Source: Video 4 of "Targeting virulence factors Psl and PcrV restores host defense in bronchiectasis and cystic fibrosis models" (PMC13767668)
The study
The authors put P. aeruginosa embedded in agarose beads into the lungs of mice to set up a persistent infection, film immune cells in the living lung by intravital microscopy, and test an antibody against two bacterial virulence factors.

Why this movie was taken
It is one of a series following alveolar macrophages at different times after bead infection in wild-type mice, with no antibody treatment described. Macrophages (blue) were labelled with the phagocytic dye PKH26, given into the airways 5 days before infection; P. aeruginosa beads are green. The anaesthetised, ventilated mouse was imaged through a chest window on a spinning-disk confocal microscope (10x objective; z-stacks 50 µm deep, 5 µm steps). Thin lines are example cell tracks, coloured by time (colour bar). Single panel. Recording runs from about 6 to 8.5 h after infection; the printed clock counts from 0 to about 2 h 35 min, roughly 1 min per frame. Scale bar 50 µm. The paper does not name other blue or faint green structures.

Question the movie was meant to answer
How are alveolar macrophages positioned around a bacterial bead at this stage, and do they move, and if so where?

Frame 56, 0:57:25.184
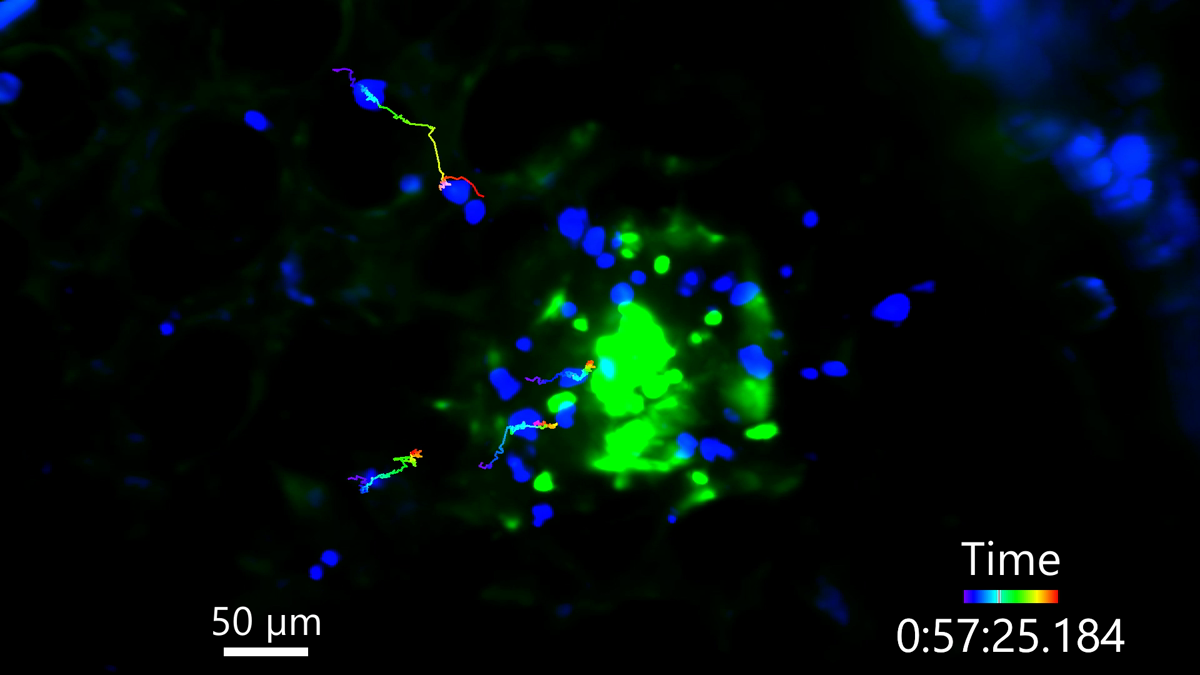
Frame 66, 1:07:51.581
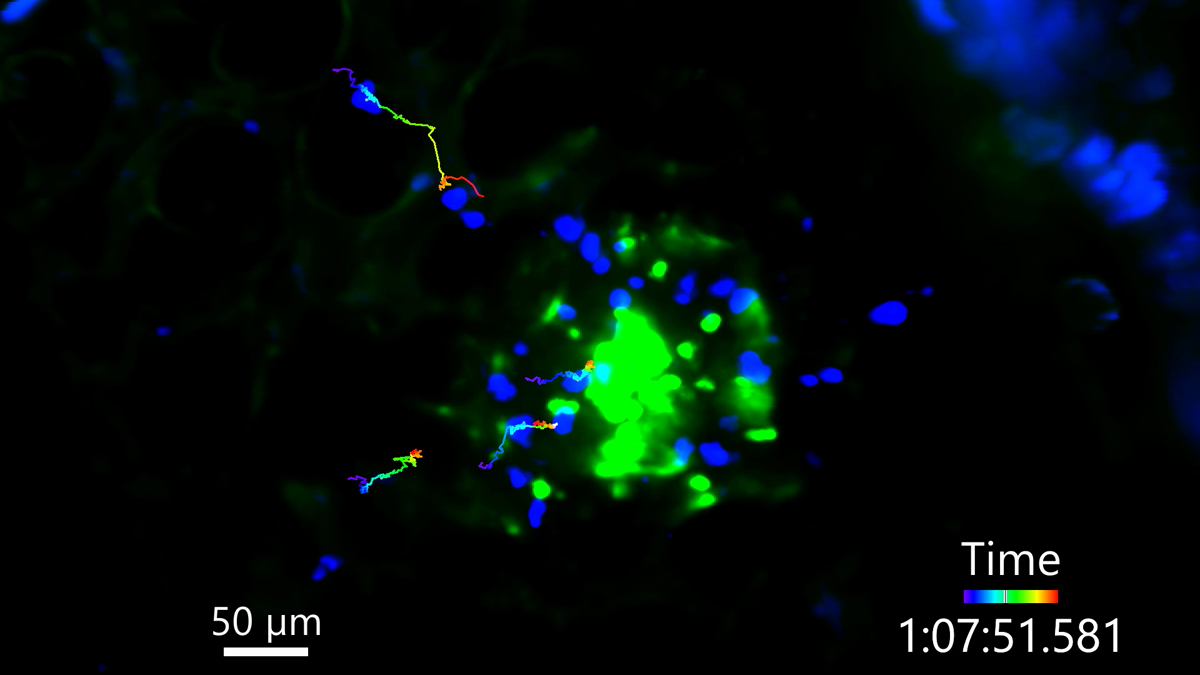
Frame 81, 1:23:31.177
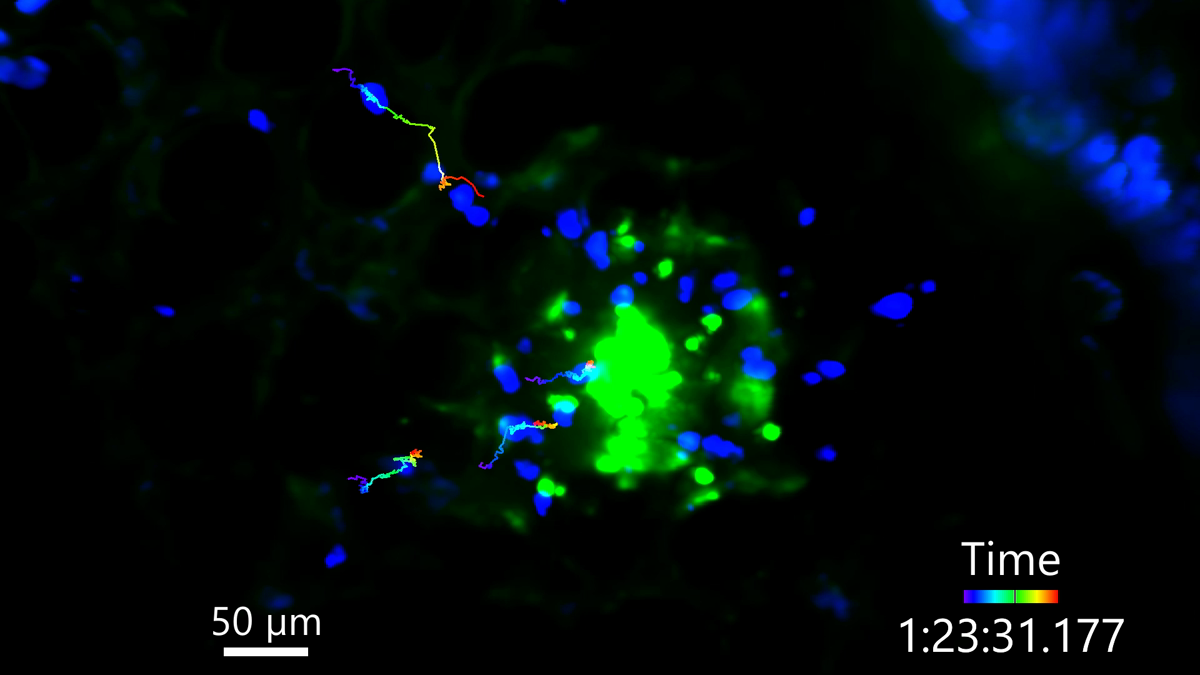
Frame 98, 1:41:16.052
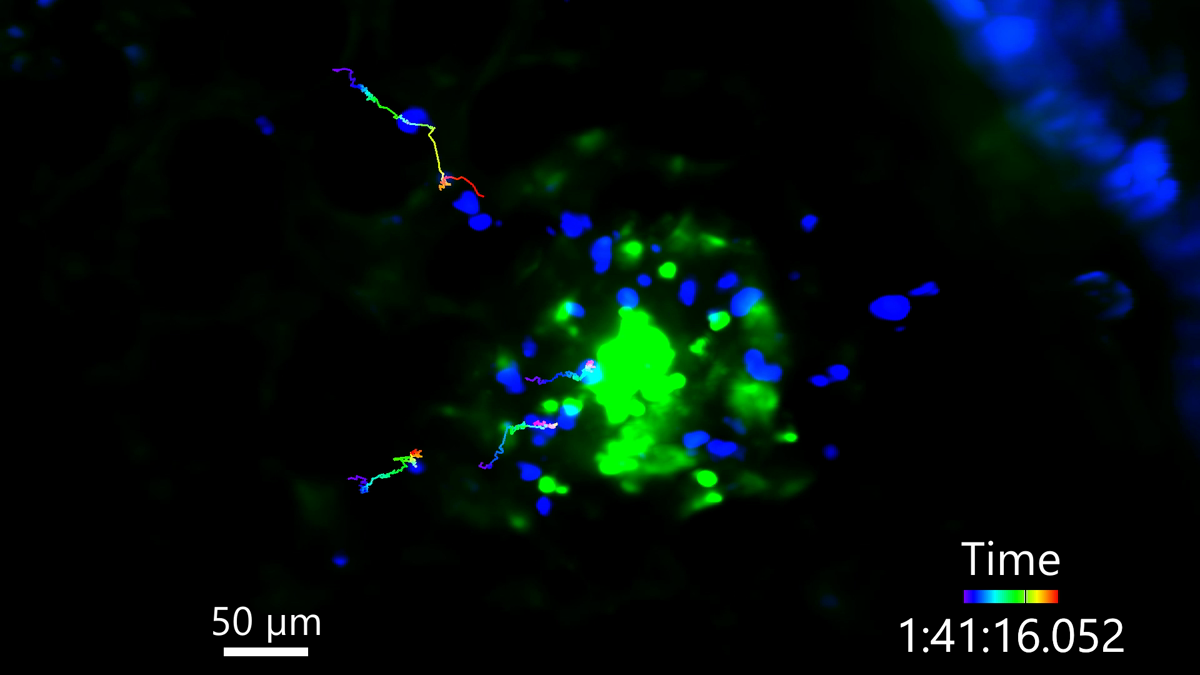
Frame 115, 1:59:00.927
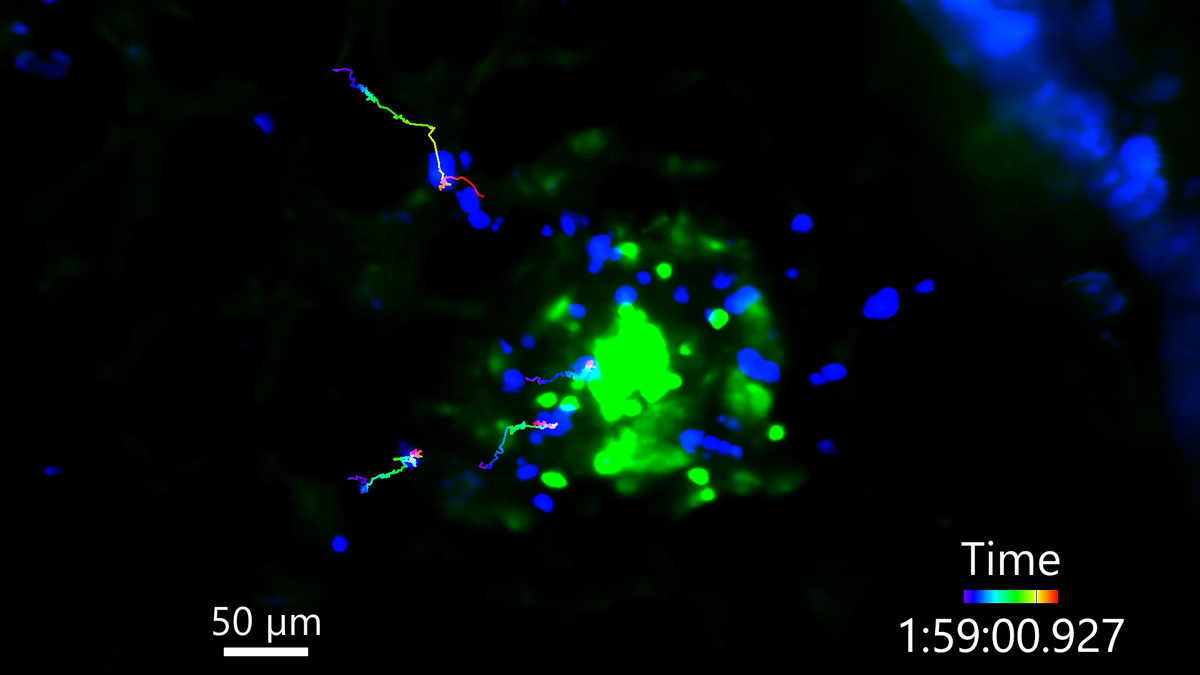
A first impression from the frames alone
Two macrophages arrive one after the other, from different starting points, at the same cell pair outside the bead. Seen: the untracked macrophage on the alveolar wall closes on this pair by about 1:23. The upper tracked macrophage then runs in, touches the group by about 2:05, and lies in one irregular PKH26-positive mass with it by 2:35. The notes treat these as separate events; together they suggest a gathering point that is not the bacterial core. Inference: the pair could be relaying an attractant, sitting over a small bacterial focus, or standing where alveolar surfaces funnel crawling cells toward the bead. Established: phagocytes can amplify recruitment through lipid and chemokine signals between cells; this is best described for neutrophil swarming.

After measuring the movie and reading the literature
Two macrophages reach one spot beside resting pair
Two lung macrophages crawl to the same spot beside a resting pair outside a bacterial bead, but only one of them joins the pair, and cell headings cannot tell whether the pair or the bead is the target.

Six hours after bacterial beads reach the lung, macrophages are still travelling toward them. The first reader saw two reach the same resting pair outside the bead and proposed a gathering point separate from the bacteria.

Part of this is in the pixels. Two bright macrophages stay together at one spot. An untracked macrophage crawls about 42 µm (37 µm after drift correction) to within a few micrometres of them, stops, dims and is never seen to join. The tracked macrophage runs about 51 µm, closes from 37 to 3.4 µm by 1:59, waits some 25 minutes on the spot where the untracked cell was, and is joined to the pair at both thresholds only from about 2:27. So two of two arrive, one of two joins, at one site. A dim blob then reappears, so the mass probably holds three cells. A third small blob had merged earlier.

Whether the pair attracts them cannot be told. The tracked run points equally at pair and core. Before drift correction, outside cells pointed slightly better at the core (0.59 against 0.53); after correction, slightly better at the pair (0.66 against 0.59; 11-12 of 18 tracks; interval -0.22 to 0.33). No null point at that radius beat the pair with all tracks; two of 24 did once the arrivals were left out, and the lean vanished in the 11 tracks that moved more than the tissue. The untracked cell heads for the pair (0.81) rather than the core (0.15), which counts against simple bead attraction.

Alveolar anatomy could explain this, because the pair appears to sit on a septal bridge and the untracked cell appears to follow a rim. The test is only suggestive: 4 and 6 of 23 rotated paths were as green as the real ones, while a drawn rim beat all 23. Guidance by walls is therefore inferred, as is bead attraction; no signal was tested.

Green signal in the pair is not above that of many outside cells, although the measure finds co-labelled ones. A nearby septal patch brightens about five-fold, but no cell enters it. Contacts outside the bead were also counted in the 0.25-3 h and 24 h movies, but no arrival like this was found in the frames viewed.

The authors show the tracked path as an example of migration toward the bead; their Fig. 4B could not be opened. Crawling within and between alveoli and gathering near a stimulus are known. What remains is one pause-then-join event, most likely bead-ward crawling, with a waypoint role possible and untested.

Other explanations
1) Pair as gathering point or relay (about 15%). For: small heading lean to the pair in corrected tracks; untracked cell 0.81 v 0.15; a third small blob also merges. Against: interval includes zero, only 1 of 2 named cells joins, lean vanishes where motion exceeds drift. Signal untested.
2) Projection overlap at different depths (about 10% for the join; likely for the tracked and untracked cells sharing a spot). For: 50 µm stack, dim cell reappears. Against: the tracked cell deforms and slides onto the pair. z-planes not available.
3) Chance meeting of patrolling cells (about 10%). For: joins outside the bead occur in other movies. Against: directed runs of 37 and 51 µm. No chance model of encounters was run.
4) Bacterial focus under the pair (about 4%). Green excess in the pair is 0-7 units, once 14; other outside cells range from -4 to 20 with co-labelled ones at 23-50, so the measure detects them. A dim or out-of-plane focus is not excluded.
5) Green septal patch 45-60 µm away as target (about 4%). It rises from 6 to about 35 while the septa ringright and below pair fade; 'septum up' also rose, 0.8 to about 10, then fell. No cell enters it by the end.
6) Tissue drift alone (about 2%): 37 and 51 µm remain after correction, though template scores fell to 0.65 for the untracked cell.

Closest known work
NEAREST OPENED: PMC12594175 (passages): mouse lung intravital imaging, PKH26-labelled AMs crawl within and between alveoli and accumulate near particle hotspots. Same: label, crawling, gathering near a stimulus. Differs: inhaled particles, no arrival at a resting AM pair described in the passages read. What is left as new: one example of a cell pausing beside, then joining, a resting pair outside a bacterial bead.
PMC13767668 (opened, source): AMs migrate toward beads at 6 h.
PMC5489177 (passages opened): zebrafish macrophage aggregates far from the infection, dependent on neutrophil LTB4. Differs: species, organised aggregates, tested signal.
PMC12890529 (listing only, not opened): sessile AMs adherent to alveoli in live mouse lung.

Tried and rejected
Phase correlation on right-hand cells as drift reference: followed cell shape, rejected. Uncorrected heading test (pair 0.53, core 0.59, null maximum 0.66) is superseded by the drift-corrected one, which leans the other way. First wall test filled cell pixels with the median along the very paths tested; replaced by one that omits them and has rim and lumen controls. Automated joins kept only as a rough guide. Literature searches gave no direct match.

